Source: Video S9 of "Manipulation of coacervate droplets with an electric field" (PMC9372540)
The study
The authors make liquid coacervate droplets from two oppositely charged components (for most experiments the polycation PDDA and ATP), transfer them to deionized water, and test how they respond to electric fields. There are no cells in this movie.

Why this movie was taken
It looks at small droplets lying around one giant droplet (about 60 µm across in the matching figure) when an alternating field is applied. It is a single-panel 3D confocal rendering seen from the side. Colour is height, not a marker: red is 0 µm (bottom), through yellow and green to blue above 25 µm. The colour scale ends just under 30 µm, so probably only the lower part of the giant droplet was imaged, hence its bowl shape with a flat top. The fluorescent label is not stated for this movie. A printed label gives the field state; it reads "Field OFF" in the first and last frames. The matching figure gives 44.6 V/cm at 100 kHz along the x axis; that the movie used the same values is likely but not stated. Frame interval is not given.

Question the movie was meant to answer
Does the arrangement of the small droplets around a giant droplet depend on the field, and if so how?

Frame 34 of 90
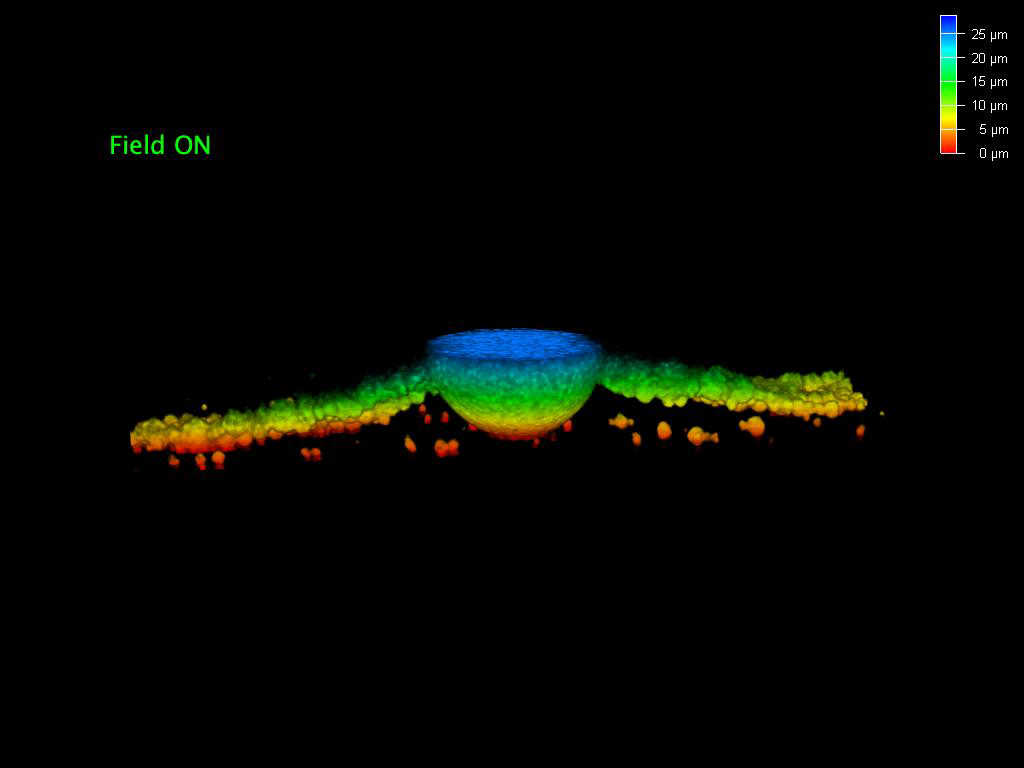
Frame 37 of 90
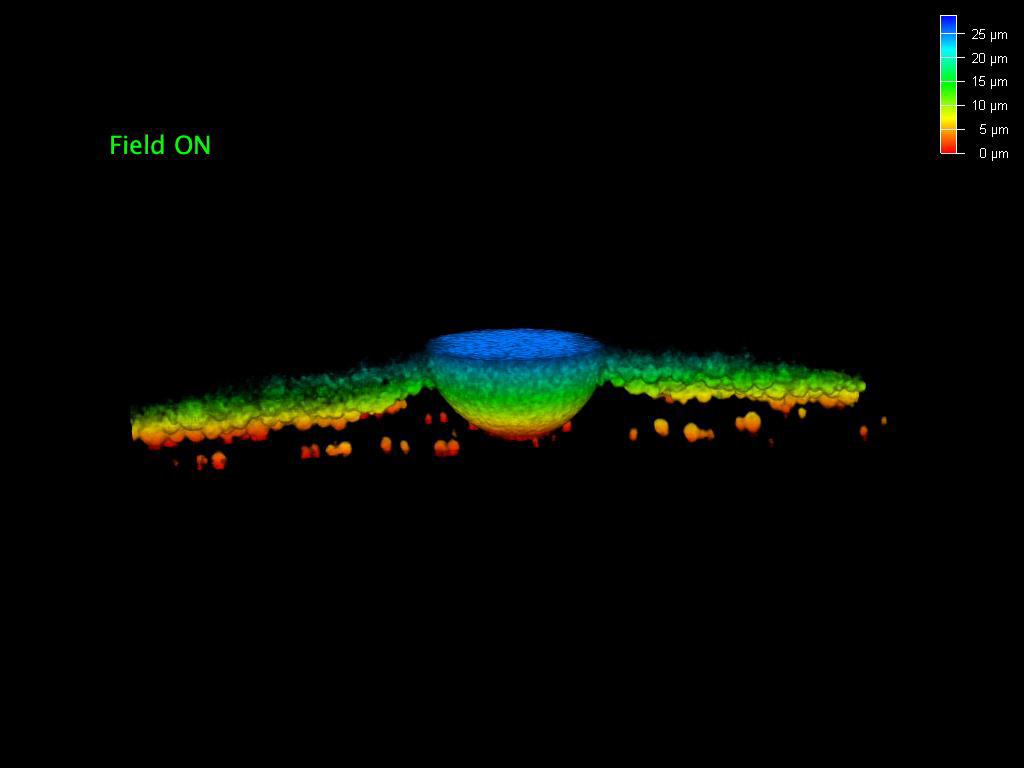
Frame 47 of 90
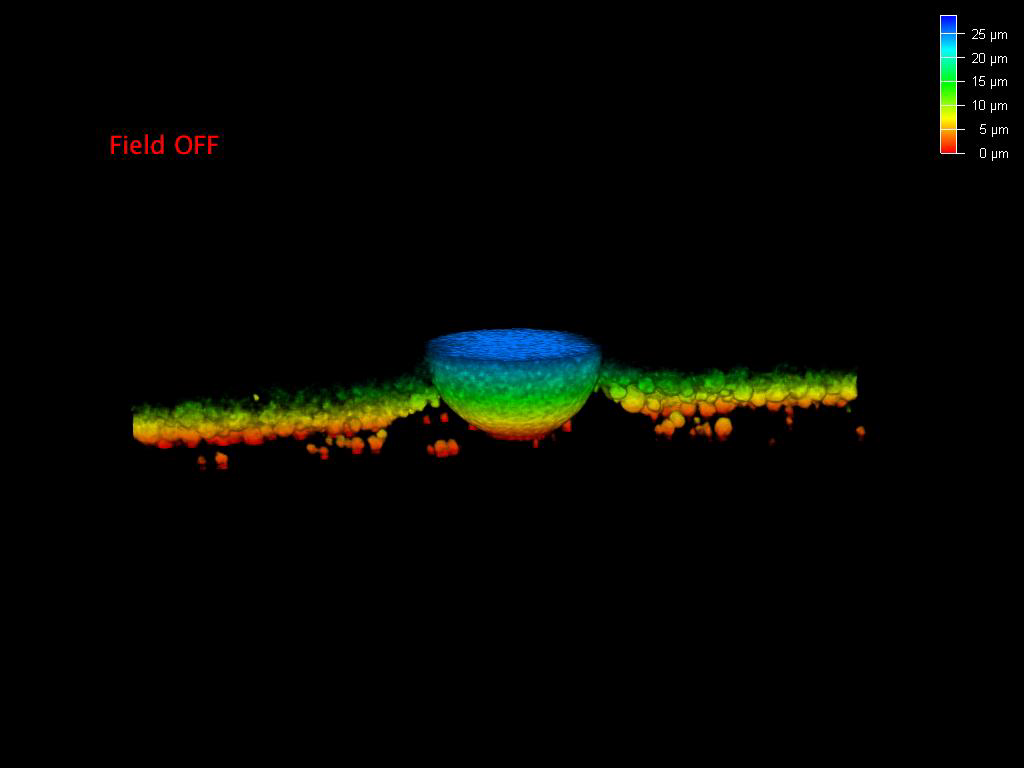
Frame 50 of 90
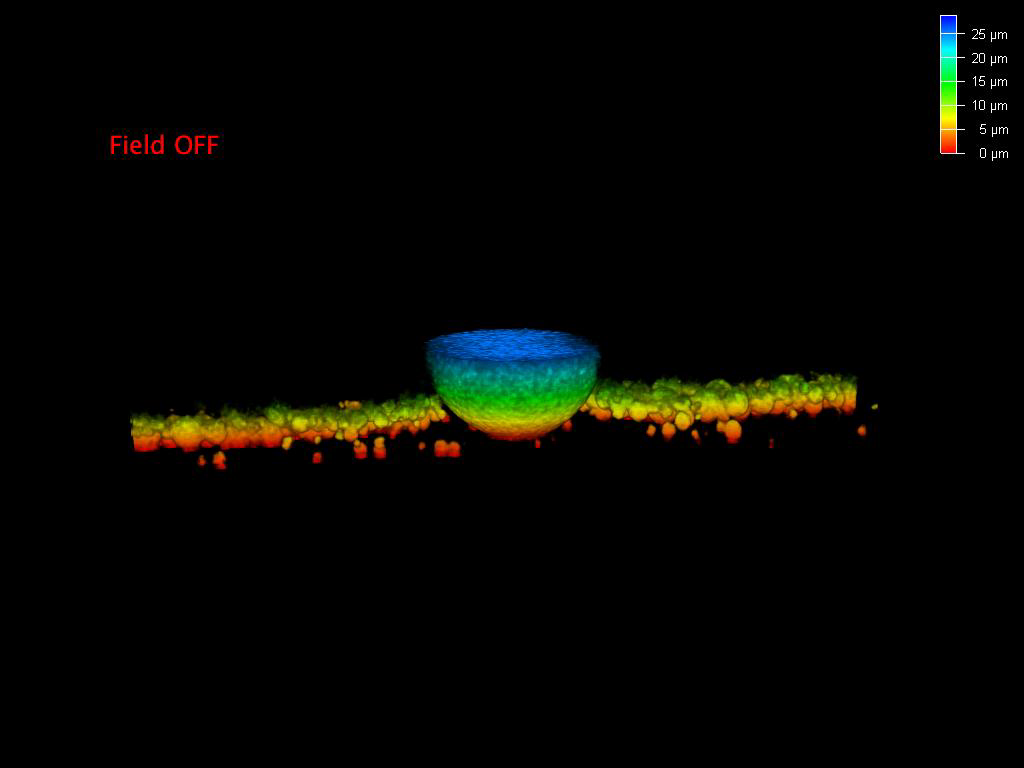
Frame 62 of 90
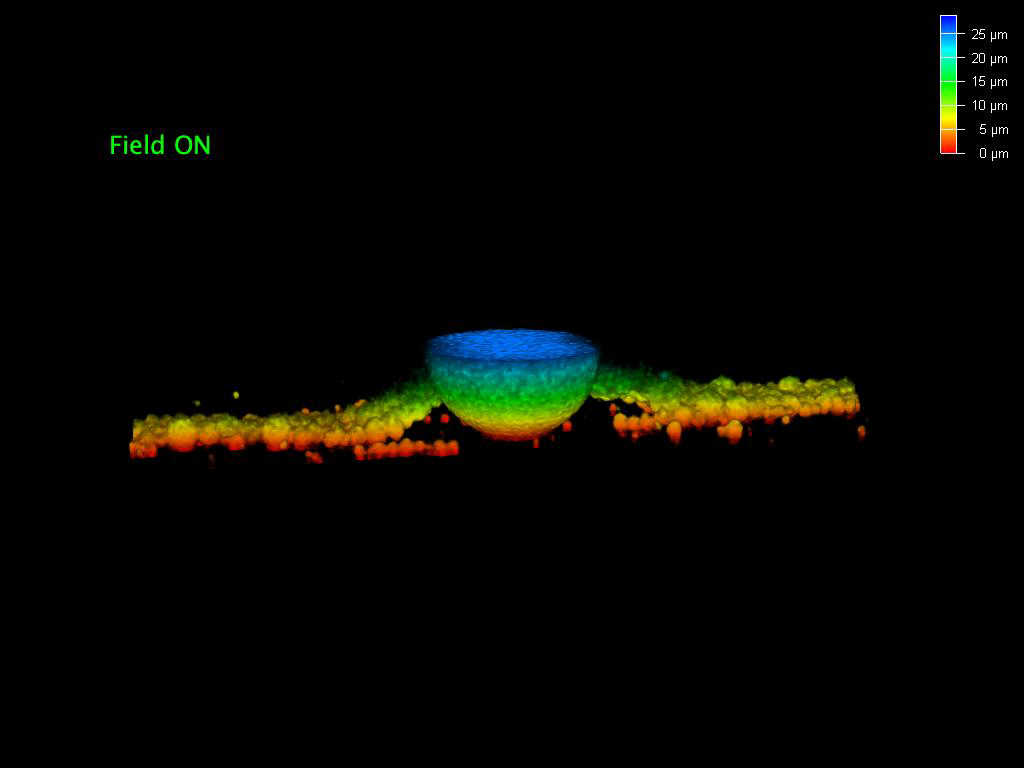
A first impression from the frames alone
The chains that fail to lift may lie beside the rows in depth, not beneath them, so lift may depend on sideways offset from the giant droplet's field axis. Seen: the giant droplet's rim appears as an ellipse about six times wider than tall, so the view is only about 10 degrees above horizontal. The height scale puts the low chain in frames 39-46 only a few micrometres below the higher row's underside, yet it appears much farther below it than that height difference allows. Inference: the leftover offset corresponds to roughly tens of micrometres toward the viewer. Low chains would then be parallel chains off the giant's axis, which corrects my earlier readings of 'under the row'. Established: attraction between aligned dipoles is strong near the field axis and weak or repulsive beside it, so lift could have an angular boundary.

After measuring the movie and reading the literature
Grounded droplet chains lie beside, not under, rows
When the field lifts rows of small droplets beside a giant droplet, the chains left on the floor that look as if they hang under the rows really lie about one giant-droplet radius to the side; why they stay down (too far off axis, not yet drawn in, or stuck) is not settled by this movie.

Two limits come first. The original stacks cannot be viewed from above here, and I followed no droplet from a low chain into a lifted row, so why some chains stay down is untested.

Small coacervate droplets lie on the floor around one giant droplet. With the field on, rows rise beside its two poles, yet some chains look as if they hang beneath them. The first reader suspected an effect of the oblique view, and that is right. The giant's flat rim appears about 5.8 times wider than tall, a view about 10 degrees above horizontal. Colour codes height, calibrated on the giant itself. In 16 of 16 comparisons (8 frames, two sides) most of the gap between row and low chain cannot be height. An approximate top view places the detached low chains about one rim radius, roughly 30 um, toward the viewer.

How far does this reach? Counting all low material, detached or not, 94% of it within 1.1-2 radii of the giant lies 0.6-1.6 radii off axis and 1.3% on axis, in 3 of 3 cycles. Beyond 3 radii this fails: 55% of low material is on axis, part of the row's own lower side. In the first cycle the right row is broad, with 17% of its high pixels beyond 2 radii lying off axis. So sideways offset goes with lift close to the giant, distance matters too, and a sharp angular boundary is not supported. A point-dipole sketch also puts the free low chains inside the upward cone, only with a weaker pull.

Do the low chains approach the row? Three of five movable groups drift inward by 0.02-0.035 radii per frame, against 0.001-0.002 for the giant's surface. One shows no drift and one depends on the window used. None rises. Other objects stay put: the pair beside the giant's base, from which a floor chain grows in the third cycle, and another to the left. They are probably stuck, but image matching was too weak to prove it.

I favour satellite chains not yet drawn in, plus stuck droplets, at about even odds; a lift force too weak to beat weight fits nearly as well.

The paper describes levitated chains at the poles, the 55-degree pair angle (Fig. S14) and attraction between parallel chains. Fig. 4F shows the low droplets without comment. What remains new is where those chains lie, for one giant in one recording: mainly a correction to how the movie is read.

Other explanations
1. Chains directly beneath the rows. Against: near the giant 1.3% of low px at |D|<0.35; gap test 16 of 16. For, at a distance: beyond 3 radii 55% of low px are on axis, part of the row's own lower side. For the detached chains about 3%.
2. Sharp angular lift boundary. For: near the giant, high px at |D| 0.6-1.6 are about 1%. Against: lifted material at |D| 0.6-1.6 on the right in cycle 1; low material on axis beyond 3 radii; in a point-dipole sketch the satellites (27-33 deg) lie inside the upward cone, only the stuck pair (64 deg) outside. The sketch ignores the floor, other chains and conductivity. About 10%.
3. Smooth fall of lift with distance and sideways offset, so weight wins. For: sketch force 4-6 times lower at the satellites than near the pole; rows sink to the floor far away. Not separable from late capture. About 35% as the main reason.
4. Floor adhesion alone. For: the base pair keeps D 1.16-1.18 in cycles 1 and 2 and the x=220 object 1.28-1.38 in 3 cycles. The pair's image match is only 0.61-0.8, and a comparator was not discriminating. Against: 3 groups drift. About 10% as the only cause.
5. Rendering or hue artefact. Against: giant recovered, results stable. Colour-um and lateral um may differ, hence rim radii. About 3%.

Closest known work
PMC9372540 (source, opened): nearest. Same movie; reports levitated chains at the poles, the pair critical angle and chain bundling. Left as new: where the unlifted chains lie, about one rim radius to the side.
PMC6190311 (opened at passages): simulated dielectrophoretic particles; similar ones repel across the field and are said to chain along it; no giant, gravity or lift.
PMC4555105 (opened at passages): induced-dipole colloids under gravity by confocal, clusters widen with field; vertical field, no giant.
PMC8755840 (opened at passages): field-induced repulsion of droplets passing on a surface; no chains or lift.
Other hits seen only as openings. None of them describes which droplets a large polarizable sphere lifts.

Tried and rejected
Ellipse fits on field-off frames failed (top edge mixed with bowl outline); only frames 44 and 74 used. Sphere radius from the meridian fit (17.7 colour-um) not used. First tracking script failed on label detection, rerun. My first summary rested on detached objects; the rerun without that rule narrowed the claim to within about 2 radii of the giant. Seven-frame comparator for the stuck pair was not discriminating. Five searches found no direct precedent.

